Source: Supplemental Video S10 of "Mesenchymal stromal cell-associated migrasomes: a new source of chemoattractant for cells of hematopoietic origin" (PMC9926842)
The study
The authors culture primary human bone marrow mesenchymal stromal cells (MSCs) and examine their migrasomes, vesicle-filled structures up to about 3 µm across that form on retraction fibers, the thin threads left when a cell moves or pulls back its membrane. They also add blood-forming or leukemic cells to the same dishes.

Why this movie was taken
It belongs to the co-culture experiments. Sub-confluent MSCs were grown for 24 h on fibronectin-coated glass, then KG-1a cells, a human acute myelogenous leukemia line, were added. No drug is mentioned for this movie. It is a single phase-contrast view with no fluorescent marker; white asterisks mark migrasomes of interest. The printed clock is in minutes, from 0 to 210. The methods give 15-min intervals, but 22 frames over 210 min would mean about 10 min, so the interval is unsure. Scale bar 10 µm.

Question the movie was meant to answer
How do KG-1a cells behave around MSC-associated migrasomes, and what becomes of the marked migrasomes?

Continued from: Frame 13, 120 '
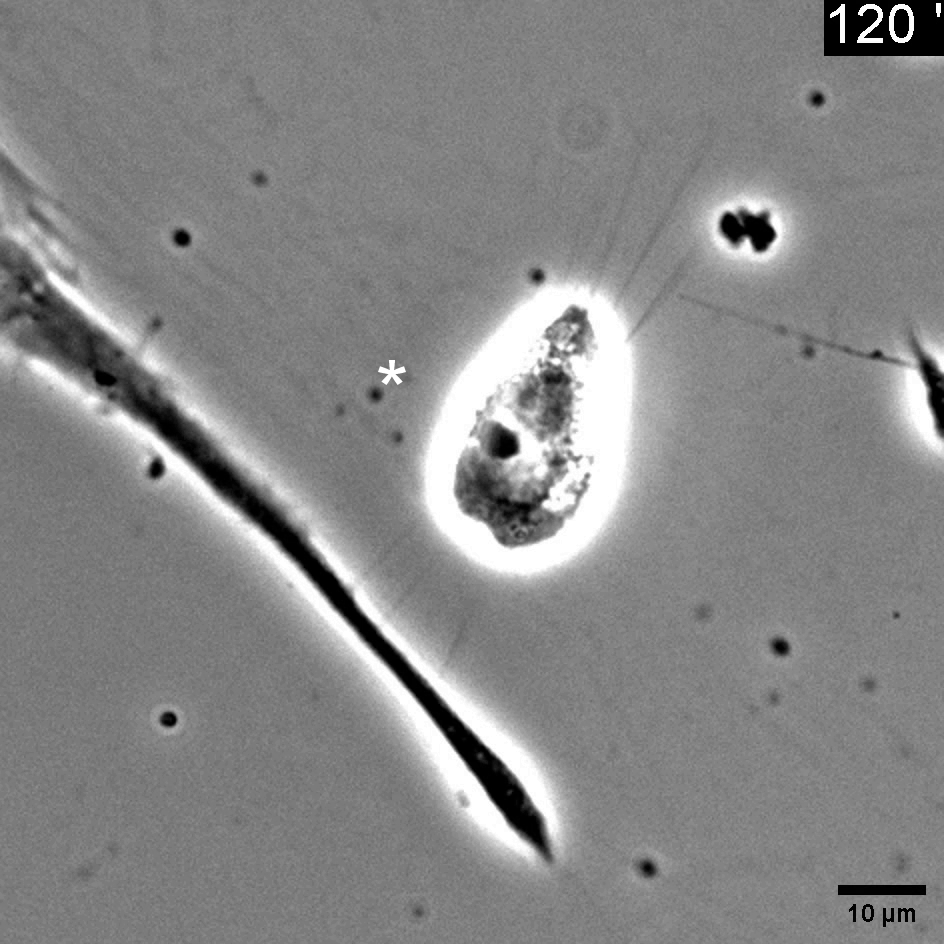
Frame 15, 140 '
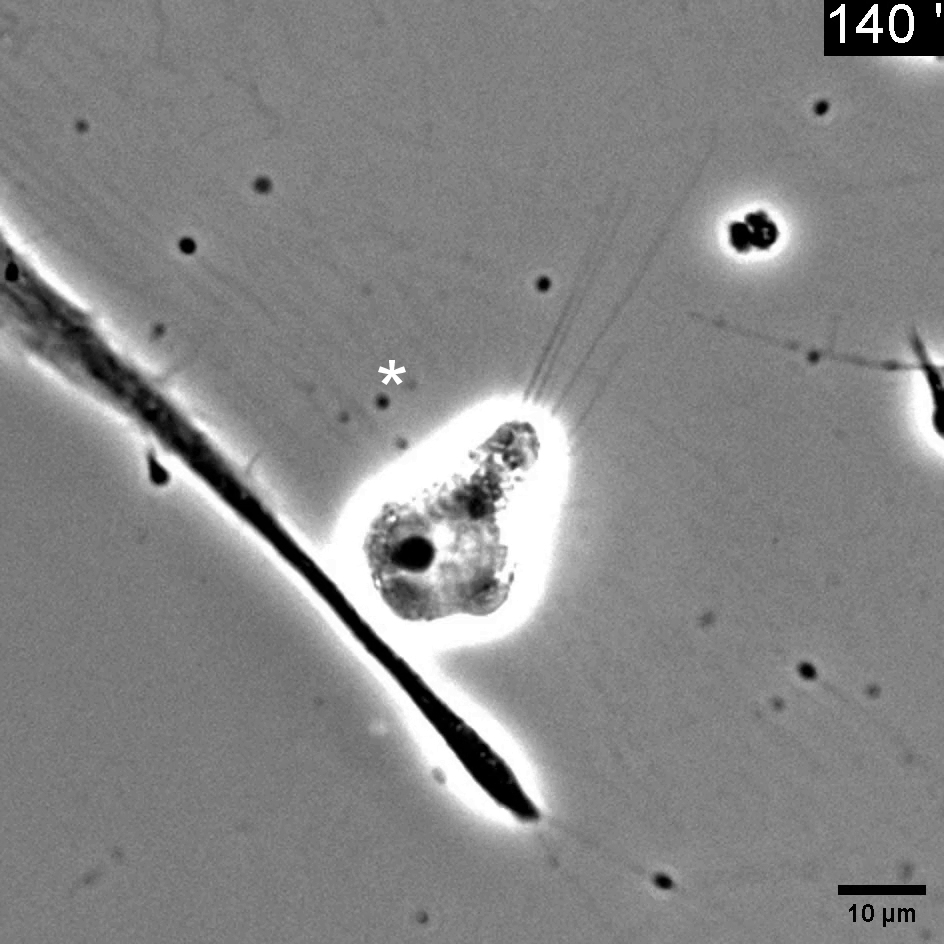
The leukemic cell keeps crawling past the marked migrasome and now comes alongside the stromal tail. Its rear advances about 7 µm in each 10 min, while its front broadens and veers toward the tail in the second. Behind a narrow waist, its knob-like rear stretches parallel retraction fibers, consistent with contraction against lingering adhesions. The halos merge, so contact with the tail cannot be judged.

The marked migrasome stays put, about 6 µm from the halo, as does a smaller body at the halo's edge. The dark spot keeps moving with the leukemic cell; at 4–5 µm it looks too large for the marked migrasome alone and may be a vacuole or inclusion.

The stromal tip withdraws about 4 µm, then 1–2 µm, and a thread now links it to a nearly stationary body beyond, probably a migrasome on a retraction fiber.

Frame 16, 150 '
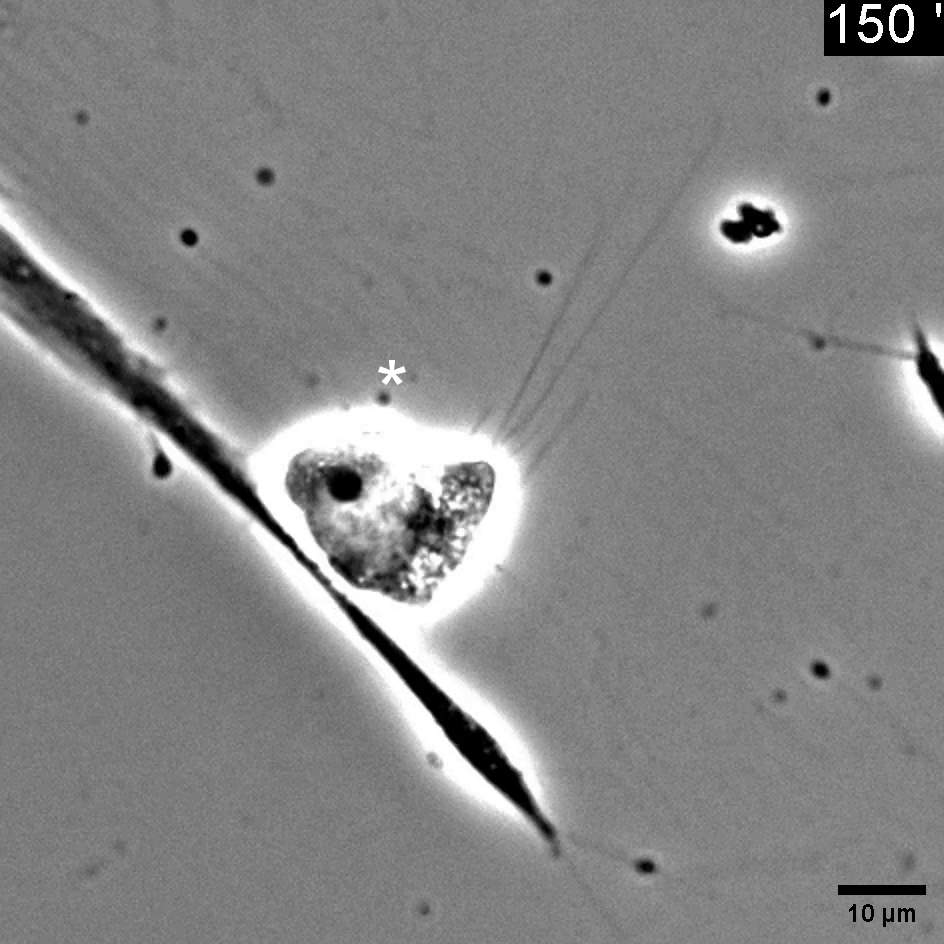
The leukemic cell has turned sharply and now crawls along the stromal tail toward the stromal cell body, which brings it close to the marked migrasome. Its dark spot moves about 11 µm with the new front, while the rear corner gains roughly 6 µm. The narrow waist disappears as the rear contracts into a compact, triangular cell, still tethered by retraction fibers.

The migrasome stays put, but the halo is now about 1 µm away and has reached neighbouring small bodies. The turn followed the tail rather than heading straight for the migrasome, so guidance by the tail, chance or attraction all remain possible, and uptake is not shown.

Next to the leukemic cell the tail looks about half as thick, though the halo may exaggerate this. Its distal bulge shifts about 3 µm inward, yet the tip now tapers 3–4 µm farther out, so it is no longer simply retracting. The body on its thread moves about 2 µm toward the tip, suggesting that the thread is pulling on it and that its anchorage is incomplete.

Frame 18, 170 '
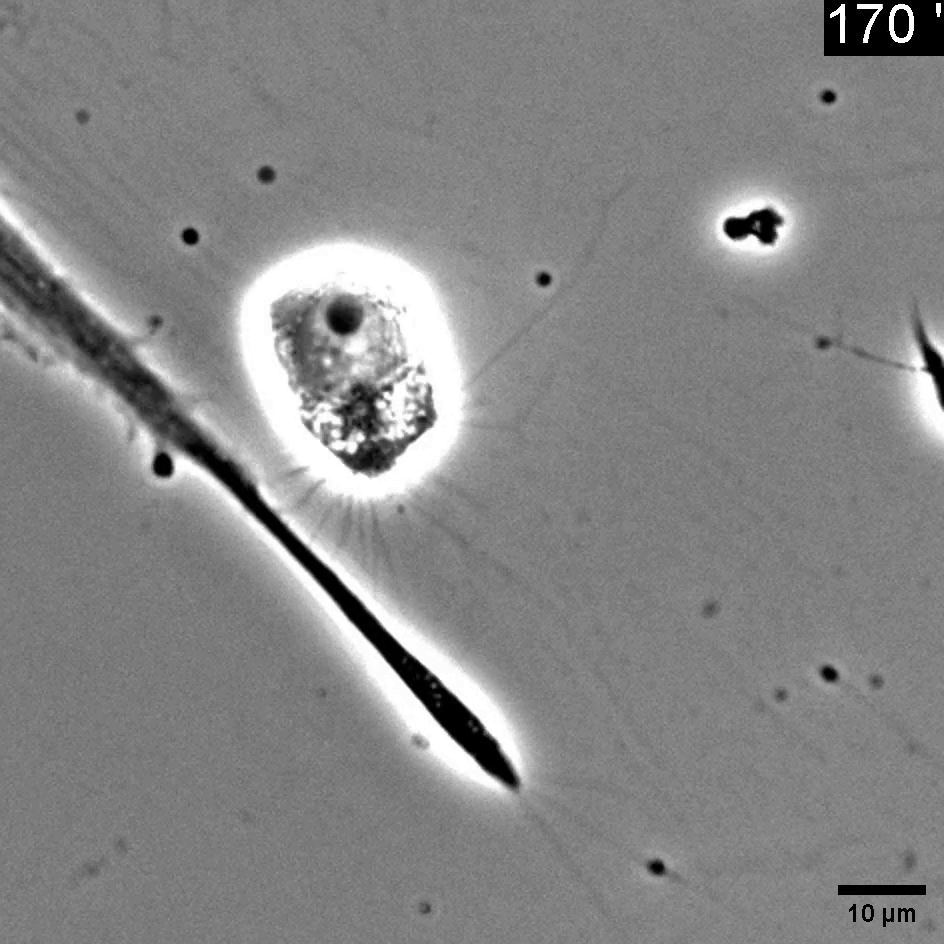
The leukemic cell has left the stromal tail and crawled directly over the marked migrasome, whose fate is now hidden. Its centre moves roughly 9–10 µm in each 10-min step. It briefly rounds up, then re-elongates with its front facing away from the tail and its granular contents at the rear. A fresh fan of short retraction fibers points back toward the tail, as rear contraction against lingering adhesions would leave, while most of the older long tethers are lost from view.

The dark spot travels about 10 µm per step with the cell and passes over the migrasome's position, but it was present before contact, so it is not evidence of capture. The sites of the migrasome and its two nearest small neighbours are all covered: uptake, displacement and simple coverage remain possible. A small body at the rear may be one uncovered by the cell's passage.

The stromal tip withdraws about 5 µm, then 1–2 µm, consistent with renewed contraction or adhesion release. The tail looks thicker again where the leukemic cell has left it, so its earlier narrowing was temporary or a halo effect.

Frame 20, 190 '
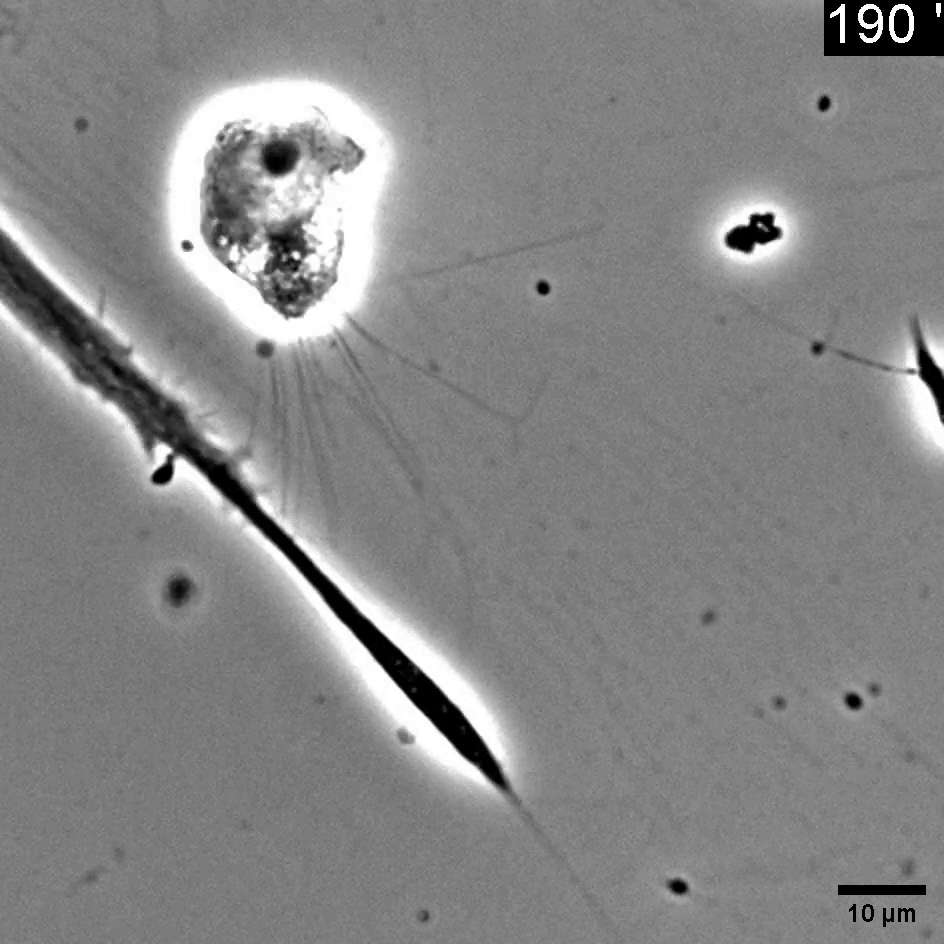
The leukemic cell keeps crawling and has cleared the ground it covered at 170 min, which is now bare: the marked migrasome and its two nearest small neighbours are all gone from their places. It moves about 10 µm in each 10 min, with granules at the rear and, by 190 min, a new side lobe at the front. Its retraction fibers stretch to about 20 µm, and an older thread swings with it, so adhesions still hold the far ends.

Three bodies appear at the rear. A faint one stays put; a tiny one travels with the rear, probably carried on a fiber, so the cell can drag bodies along; a blurred 2-µm one emerges at 190 min. That last is larger and paler than the marked migrasome, about 1.4 µm wide, and looks more like a grey body the front has just covered, so it is a weak candidate for the displaced migrasome. Losing three bodies together shows that the passage swept or took up material, but not which.

The stromal cell extends a spiky protrusion onto a neighbouring body, then draws back, leaving it on a short stalk. At its tail, the body previously linked to the tip drifts about 3 µm away, suggesting that link has loosened or broken.

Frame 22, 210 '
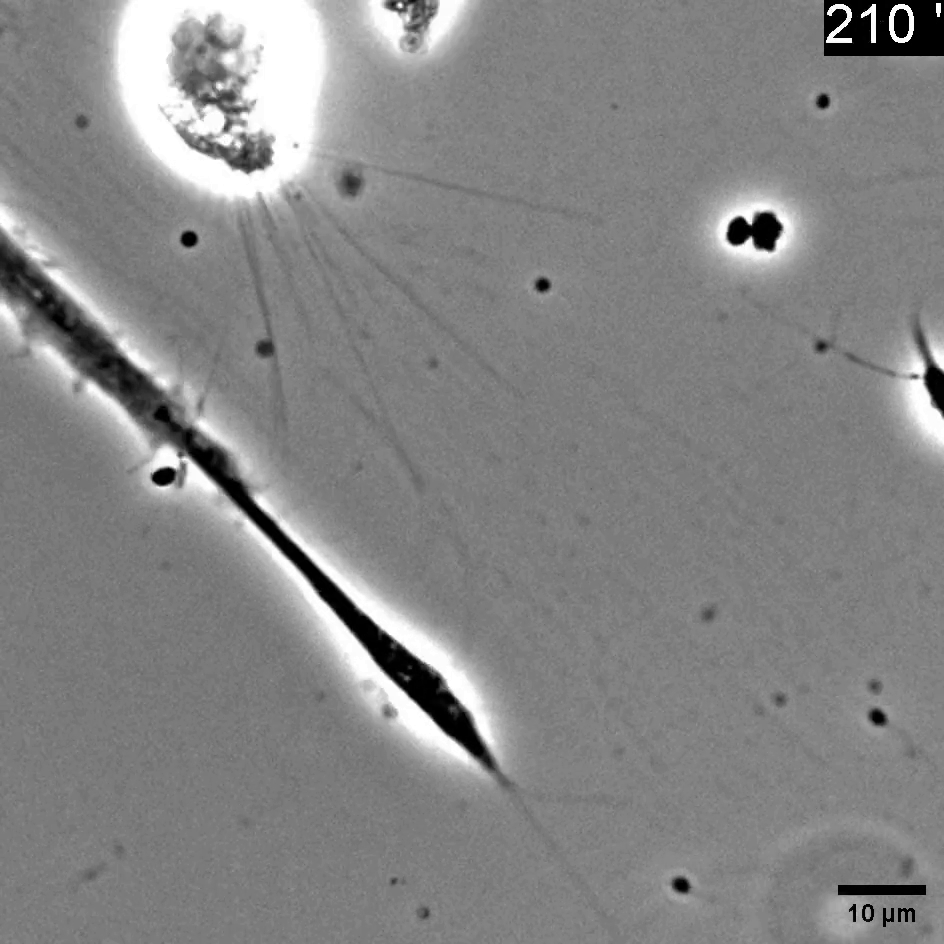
The leukemic cell is leaving the area, its rear advancing about 10 µm then 8 µm per 10 min, and it rounds up as it nears the edge of view. The internal dark spot travels with it, then disappears as the cell thickens. Its rear fibers stretch further: one pivots about a fixed far end and lengthens beyond 30 µm, and a kinked one straightens, as expected of threads pulled against firm adhesions.

The sites of both marked migrasomes and of the second one's two neighbours stay bare. The blurred body uncovered earlier stays put but remains larger and paler than the second migrasome was. The dark body beside the cell is the stromal cell's outer swelling, which has sat there since about 60 min and reappears intact once the halo withdraws, so it is neither marked migrasome. The movie therefore ends with lasting loss of marked bodies where the cell passed, alongside others it crossed or brushed without removing, and without proof of attraction or uptake.

The stromal tip withdraws another 3 µm, mostly early. The stalked body is left behind, while a dark piece, perhaps the stalk's retracted base or a torn fragment, is drawn over or into the stromal cell.

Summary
Stromal cells leave retraction fibers where adhesions hold withdrawn membrane to the fibronectin; swellings on these fibers can mature into migrasomes. The leukemic cell moves by protruding at the front and contracting at the rear. At 0' it is rounded. By 30' it has polarised and covered the first marked migrasome, then crawls at about 1 µm/min; by 60' it has moved off and the site is bare. At 40–60' it bends and probably drags the main stromal fiber; the inner swelling then appears to recoil at 70' and slides toward the stromal cell until about 100'. The leukemic cell turns away, meets a debris-like clump by 90', and returns by 110' without removing it. At 120–150' it passes the second marked migrasome, a body that first appeared at 20', reaches the stromal tail and turns along it. It covers that migrasome at 160–170' and leaves by 210', rounding up and stretching its own retraction fibers. Meanwhile the stromal tail shortens unevenly, probably through contraction and adhesion release.

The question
The movie answers partly. The leukemic cell crawls over both marked migrasomes, by 30' and at 160–170', and both are missing once it moves off: the first site is bare from 60', the second by 190', when two small neighbours are gone too. Coverage alone does not remove a body: one of similar size, hidden at 70–110', is back unchanged in its place at 120'. The cell also leaves the clump behind. Displacement, uptake and rupture all fit the losses, because the halo hides each encounter and no clear displaced match is found. In a companion movie, normal CD34+ progenitors cross larger, fiber-bound migrasomes that stay in place, which hints at a difference but compares unlike bodies. SDF-1 in such migrasomes is reported to attract KG-1a cells [PMC11473597], but attraction is not shown here, since the cell passes the second migrasome at 120–140' and then turns along the tail. Interaction and loss are therefore clear; uptake and directed seeking are unresolved.

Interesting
First, retraction fibers seem to move their swellings both ways. The swelling beyond the leukemic cell barely moves until 110', then slides about 14 µm away from the stromal cell by 210', while nearby off-fiber bodies stay. Tension from an unseen distal attachment could pull it once the dragged segment is freed. The motion is clear, the cause a guess; laser-cutting fibers with membrane labelling would test it.

Second, the leukemic cell lays its own long retraction fibers (50', 150', 210'). It may therefore shed migrasome-like bodies that mix with stromal ones. The fibers are clear, the shedding is not; labelling each cell type's tetraspanins differently would assign origins.

Third, the dark 4–5 µm spot seen inside the leukemic cell from 110' looks like captured cargo but probably is not: a round body of similar size is already there at 10', before either marked migrasome is touched, and is seen until 90'. It is probably one vacuole or organelle whose contrast changes with cell thickness and focus. Its identity is uncertain; confocal imaging with stromal membrane and leukemic lysosome labels would distinguish these.

